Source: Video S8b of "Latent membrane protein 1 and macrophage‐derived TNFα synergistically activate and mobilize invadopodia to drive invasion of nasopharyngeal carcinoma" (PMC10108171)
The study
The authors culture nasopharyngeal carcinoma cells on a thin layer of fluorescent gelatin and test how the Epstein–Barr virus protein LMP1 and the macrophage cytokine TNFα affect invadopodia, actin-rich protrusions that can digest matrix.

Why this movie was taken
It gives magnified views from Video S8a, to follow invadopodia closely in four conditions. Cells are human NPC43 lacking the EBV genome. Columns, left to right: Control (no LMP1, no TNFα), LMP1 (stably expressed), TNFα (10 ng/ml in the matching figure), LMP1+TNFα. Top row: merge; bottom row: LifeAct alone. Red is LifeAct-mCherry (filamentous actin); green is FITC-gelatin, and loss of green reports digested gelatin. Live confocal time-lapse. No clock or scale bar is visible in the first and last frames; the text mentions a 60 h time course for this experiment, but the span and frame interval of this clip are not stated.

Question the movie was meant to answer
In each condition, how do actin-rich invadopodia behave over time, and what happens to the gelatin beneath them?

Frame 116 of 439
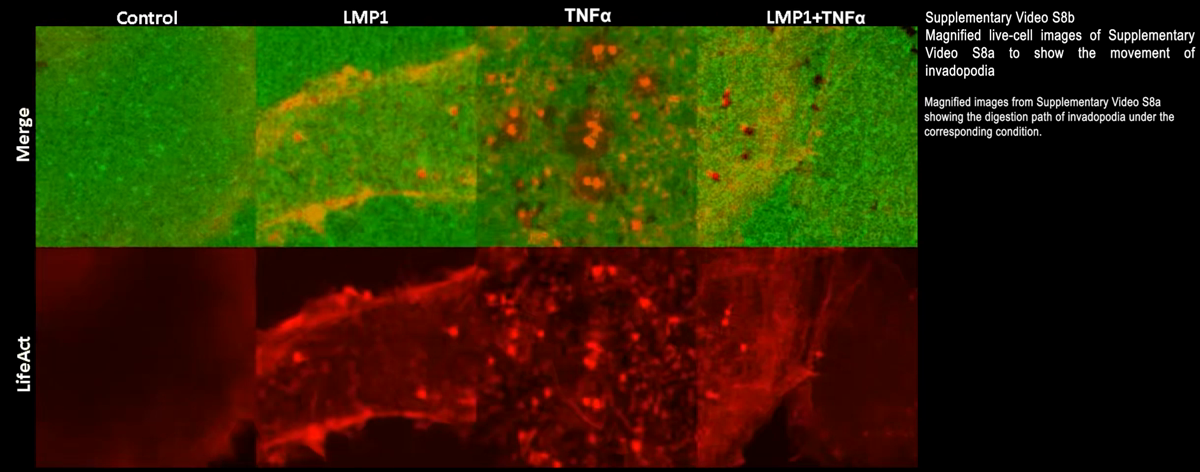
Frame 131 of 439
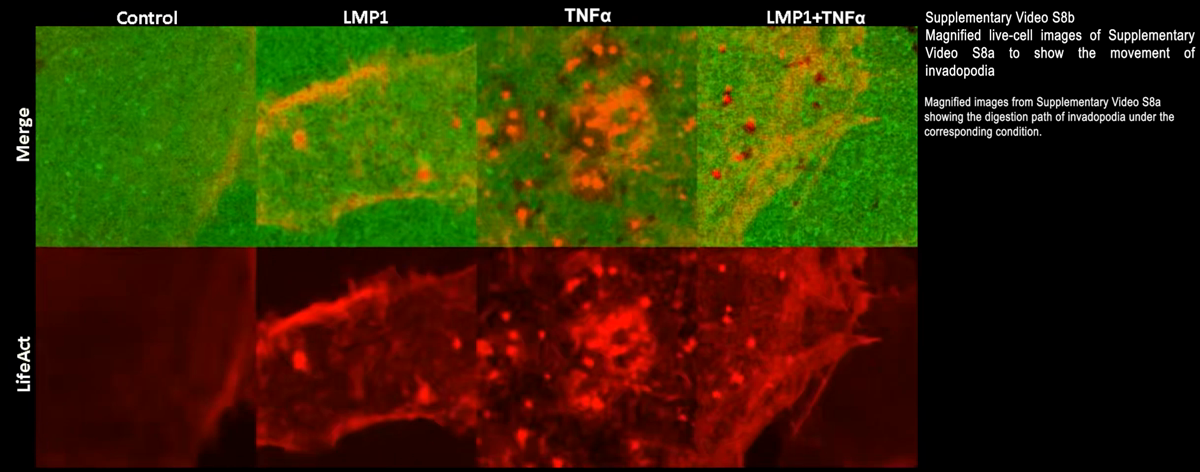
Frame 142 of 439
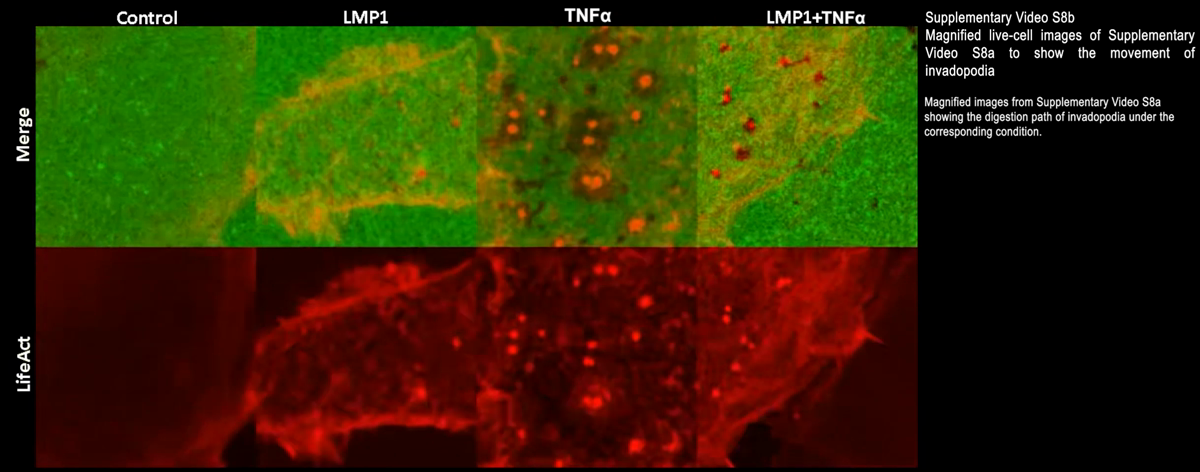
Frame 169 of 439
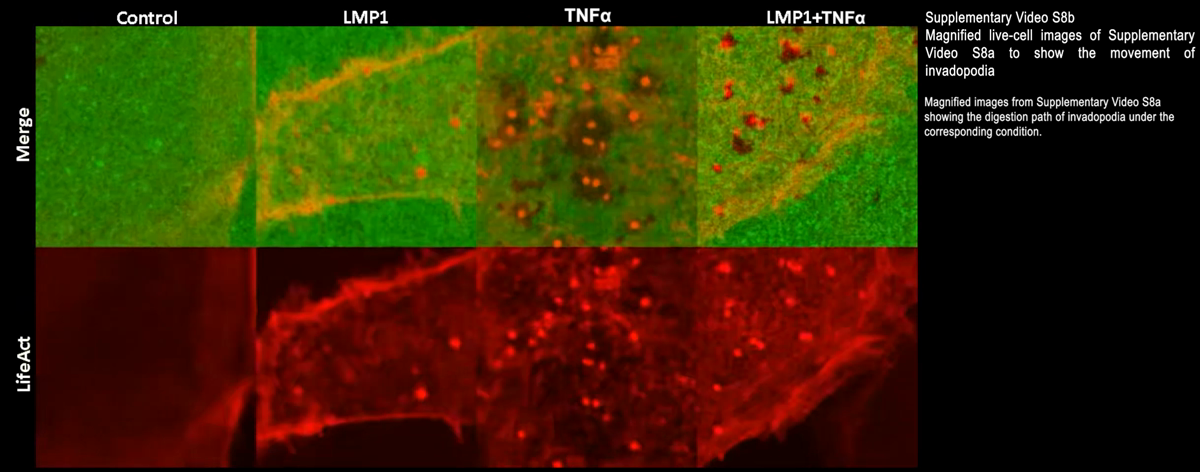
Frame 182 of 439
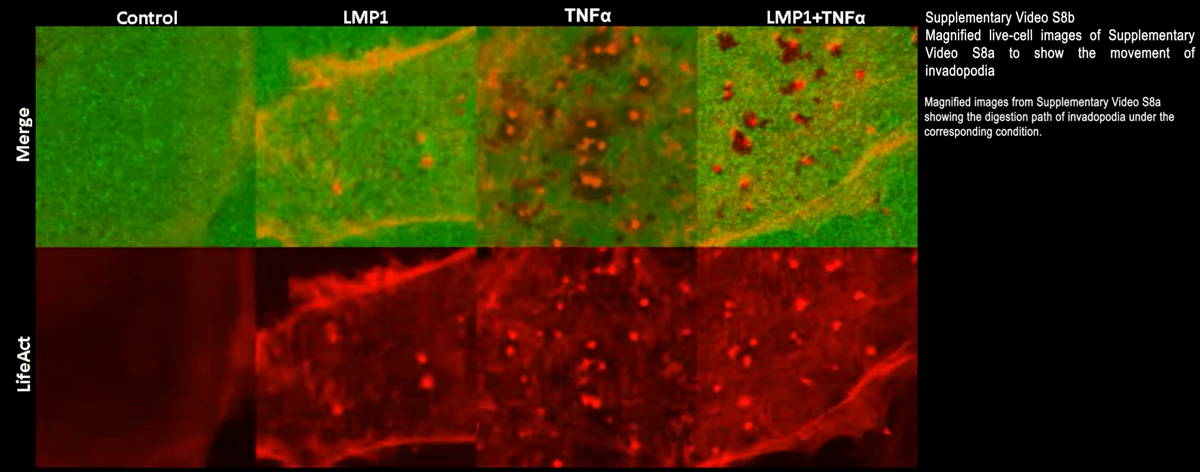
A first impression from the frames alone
Invadopodia seem to switch from a pinned state to a path-cutting state after a long pause. The frames show puncta over small pits that barely grow for many frames (FITC-poor area about 1.3% of the field near frame 116 in the notes). Erosion then rises steeply (about 5% at 182, 19% at 240) and becomes irregular, with cores at pit borders. Some cores present before the rise, such as the left pair, are still there at about frame 213, so new core formation alone may not explain it. Inference: a second step after core assembly, such as protease loading, adhesion release or faster core renewal, may turn a fixed core into an eroding one. Much of the increase could still come from newly formed cores.

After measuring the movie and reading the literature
Most later digestion starts at new actin spots
In one cancer cell given both stimuli, digestion of the gel paused and then rose steeply; about four fifths of the added damage began at new actin spots, while of five early spots two never spread, two spread after their actin faded and came back, and one spread slightly without a gap.

Limits first: this is one cell. The only movie of the same treatment, S8a, shows that same cell, and nothing in either movie reports protease or adhesion. Cause is therefore untested.

The observation holds. Digested area stays near 0.8-0.9% from frame 80 to 116, then reaches 4.8% at 182 and 19% at 240. Cores rise about fourfold to frame 200, and erosion per core more than tenfold, so core number alone is not enough.

The interpretation holds only in part. Five sites with early cores lie behind the margin. At two of five, including the left pair given as evidence, actin stays bright for the whole of frames 40-300 while the pit hardly changes (96 to 103 px and 40 to 47 px between 116 and 240). At three of five, a pit that had been small or faint for tens of frames starts to spread within frames 118-142. In two of these three the actin core had faded and returned before erosion (lower-middle and top-left). In one, upper-middle, a core was present in 51 of 51 images beforehand, but it split as the pit grew. Thus a pause followed by spread is real at the level of a site, yet an unbroken fixed core that starts to erode is seen at most once or twice, and the clearest case adds only 116 px.

Most of the rise comes from elsewhere. The three restarted sites supply 1340 of 6,844 px added between frames 116 and 240, about 20%, and 999 px of that is a single pit. The remaining 80% is almost all in new pits, which appear a median 4.5 images after their core; 20 of 22 did so within nine images.

Results against a simple 'new erodes, old does not' rule are these: the top-left core preceded its erosion by about 50 images; five pits born at frames 230-300 stayed small; life and erosion rate do not correlate. The 1.5% share that tracking gives to old cores (0.5 to 12.4% across settings) is too low, since tracks break at the gaps.

Restart of three sites in one window as the cell spreads, and the peripheral ring in S8a and Figure 5E, suggest a shared change in time or position; these cannot be separated here (inference).

The paper assigns stationary and mobile invadopodia to different treatments. Finding both in one co-stimulated cell is what remains. Differences between puncta in degradation are already known (PMC4103095), so interest is modest.

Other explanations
1. The same fixed core turns into an eroding one. For: 1 of 5 sites (upper-middle) with no gap, +116 px, about 1.7% of added area; its core splits in two near 119 and 144. Possibly top-left if its gap is only loss of focus. Against: 2 of 5 sites (3 cores) never spread. As the main source of the rise 5%; as something that happens at least once 45%. 2. A shared cell-wide change restarts old sites and starts new ones. For: three old sites restart at about frames 118-142, as the margin spreads; S8a erosion is a peripheral ring. Against: neighbours 30-50 px away stay fixed. About 50% as the underlying cause; time and place are confounded. 3. Core gaps are loss of focus, not disassembly. Against: the left pair stays bright in the same images. About 25%. 4. Display, drift or bleaching artefact: area is normalised per frame, and three thresholds give the same result. About 3%. 5. Second cell crossing at 63-116 made the right-hand pits, which then hardly grew: plausible, but irrelevant to the rise.

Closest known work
PMC10108171 (source, opened in passages): mobile and stationary invadopodia, and local dissipation and re-formation, are described, but assigned to different treatments; here both occur in one co-stimulated cell. PMC4103095 (opened in passages): tracks LifeAct puncta and the gelatin under each, separates degrading from non-degrading puncta, measures lifetime, edge distance and time to maximum degradation; the nearest method and shows that puncta differ. Left as new: a paused site that restarts, and long-lived cores over pits that stopped spreading, in one cell. PMC10006204 (opened in passages): lifetimes of minutes to hours and cell speed; no pit growth per core seen. PMC3667784 and PMC4430312: search abstracts only, not opened. PMC2171731: not in the open collection; I recall stationary and motile classes there but could not check.

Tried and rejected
Whole-panel phase correlation gave inconsistent drift and was replaced; the first onset map was drift-smeared. A general 'long life means weak erosion' law was tested and not found (rho -0.13, p 0.35). The claim that old cores give only 1.5% of erosion was withdrawn as the headline, because trackers break at the gaps; site counting gives about 20%. The claim that the switch is wholly refuted was withdrawn after the top-left site was inspected. A group-sum line in a check overflowed (unsigned integers) and was not used; per-pit values from that call and the sums in a check were. The left pair shares one measuring window, so its two traces are not separate.

